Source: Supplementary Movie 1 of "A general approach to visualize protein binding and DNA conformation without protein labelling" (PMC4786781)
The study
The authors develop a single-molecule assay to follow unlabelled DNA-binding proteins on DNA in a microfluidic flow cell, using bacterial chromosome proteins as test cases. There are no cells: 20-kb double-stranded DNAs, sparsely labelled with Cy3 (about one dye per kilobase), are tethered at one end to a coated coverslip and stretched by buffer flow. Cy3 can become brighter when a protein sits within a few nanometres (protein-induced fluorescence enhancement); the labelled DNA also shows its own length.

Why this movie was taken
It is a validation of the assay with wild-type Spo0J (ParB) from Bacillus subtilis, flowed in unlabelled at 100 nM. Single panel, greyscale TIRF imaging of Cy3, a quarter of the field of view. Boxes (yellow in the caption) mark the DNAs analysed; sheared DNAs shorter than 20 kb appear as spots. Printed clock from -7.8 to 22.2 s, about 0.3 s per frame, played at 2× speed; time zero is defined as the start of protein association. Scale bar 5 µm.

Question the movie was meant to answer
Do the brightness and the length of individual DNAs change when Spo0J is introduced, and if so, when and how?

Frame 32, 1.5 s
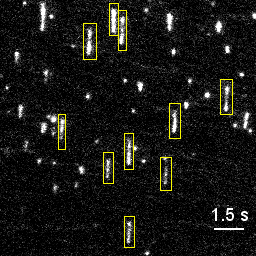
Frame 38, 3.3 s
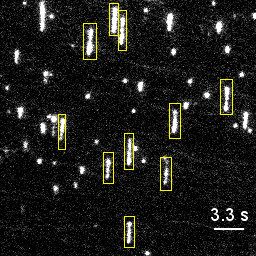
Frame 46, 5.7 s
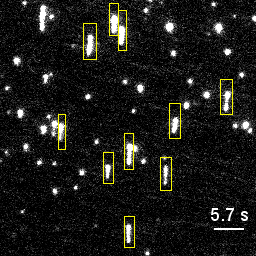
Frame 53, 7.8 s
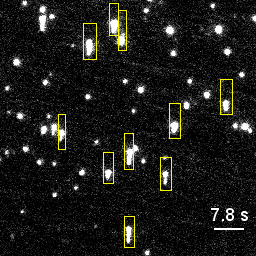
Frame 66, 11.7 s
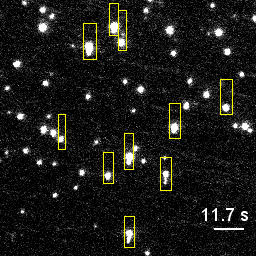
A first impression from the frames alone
A spot that was bright before protein travels about 2–2.5 µm toward the tether end, carried as the free-end knob of a faint DNA. Seen: this spot is the brightest object in the left cluster from frame 1. It holds its place until about 4.2 s, then descends steadily (clear at 4.8, 5.7, 6.6, 7.5 and 9.3 s) and settles by about 12–13 s. The small spot next to it stays fixed, so this is not stage drift. A faint stalk is visible below it before it moves and disappears as it descends. Inference: it is not a surface-fixed sheared DNA, as the notes assume for most spots. It is probably a dye-rich or pre-folded free end of a tethered DNA, or a particle attached to one. It therefore acts as an accidental position marker for the free end, separating real retraction from brightness redistribution or loss of signal at a dim end.

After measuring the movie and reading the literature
A bright DNA tip is reeled to its anchor
One spot (1 of 1 studied), already bright before protein arrived, moves about 2.4 micrometres toward the anchor on the same schedule as its neighbour DNA when Spo0J compacts DNA, most likely because it is the loose tip of a faint anchored DNA.

The first reader picked one unboxed spot in the left cluster and proposed that it is the bright tip of a tethered DNA, reeled in as Spo0J compacts the molecule. For this one molecule (1 of 1) the movement is confirmed and the reading is the best supported, with one link unproven.

The unproven link comes first. If spot and faint stalk are one DNA they should sway together. Over ten frames the correlations had the right sign but were not significant (r 0.54, 0.52, 0.20; p 0.11, 0.12, 0.57). Connection therefore rests on position: the stalk lies in the same columns before protein, brightens in place, and is overrun from above until the spot stops on its base.

The movement itself is clear. The spot holds its height until just after 4 s, then passes through all intermediate heights and settles at 12-14 s, about 2.4 µm lower, with almost no sideways shift. Nothing remains at the start, so one spot is not fading while another brightens. The small neighbour moves less than half a pixel, so this is not drift. The schedule equals that of the adjacent boxed DNA: onset 4.5 s and half-way 7.2 s for both.

The spot was mobile before protein. With the neighbour modelled out, its lateral wander is 0.66 px, against 0.10-0.21 px for 6 of 6 stationary compact spots and 0.09 px for a simulated fixed spot in the same surroundings. After collapse it falls to 0.23 px. That argues against a spot firmly stuck to the glass.

As a class the other movies agree: with bridging-defective R82A, 1 of 60 peaks ends lower, probably a tracker error, against 25 of 58 here; HBsu DNAs shorten and some re-extend. No second knobbed molecule was identified, so the object itself is unrepeated.

Against the simple reading: the visible length is about 2.5 µm, not 3.7 µm, which suggests a sheared or end-folded DNA; the average slope, 0.30 µm/s, is below the paper's mean of 0.51 but within its histogram; dye-free DNA beyond the knob would be invisible; clipping hides its true brightness. What the knob is made of is unknown.

The biology is already in the paper: compaction to the tether, and a quantum dot on the free end giving matching lag and rate. The dye control, mutant and dose figures agree. Later ParB work also follows a quantum-dot DNA end. What remains is one accidental example, with no new mechanism.

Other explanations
1) Two fixed spots exchanging brightness: intermediate positions in successive frames, nothing left at the start; <2%.
2) Drift: neighbour <0.5 px; <1%.
3) Surface-stuck spot torn off at ~4.2 s: mobility before protein is about 3 to 6 times that of fixed spots; loose contact not excluded; ~4%.
4) Bright internal patch with undyed DNA beyond: no signal above it, but dye-free DNA would be invisible; ~10%.
5) Separate particle or second DNA not joined to this stalk: sway correlation did not reach significance, but the spot ends on the stalk base and ~7 px to the side of and ~6 px above the boxed DNA's endpoint; ~3%.
6) Knob made by Spo0J: bright in frame 1; rejected.

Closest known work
Nearest: PMC4786781 (source, opened): same protein, dose and DNA length, free end tracked with a quantum dot during Spo0J compaction. Left as new: only that one accidental bright Cy3 knob in this movie does the same.
PMC10626269 (opened in passages; preview of Molina et al.): ParB compaction of lambda DNA read by a quantum dot at the DNA end; about tags and CTP.
PMC12377632 (opened in passages): free-end fluctuation of flow-stretched DNA with a quantum dot; no ParB.
PMC11317135 (opened in passages): ParB compaction of doubly held DNA, no free end.
PMC6271276 (search listing only): dendrimer condensation of tethered DNA under flow.
The source's earlier Spo0J bridging paper (its ref. 18) was not found by the search and not read.

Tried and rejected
A check: knob jitter of 0.76 px could have been inflated by the close neighbour; redone with the neighbour modelled and a simulated null, 0.66 against 0.09 px. The separate neighbour fit of a check jumped to the knob; discarded. A check: joint fit hit its width and stalk bounds; only the neighbour centroid is used. A check: returned nothing; replaced by centroid tracking, which can jump between close objects. Box-edge tracks are noisy before protein; only later onsets are used, and one box overlaps another DNA. Sway-together test: not significant.

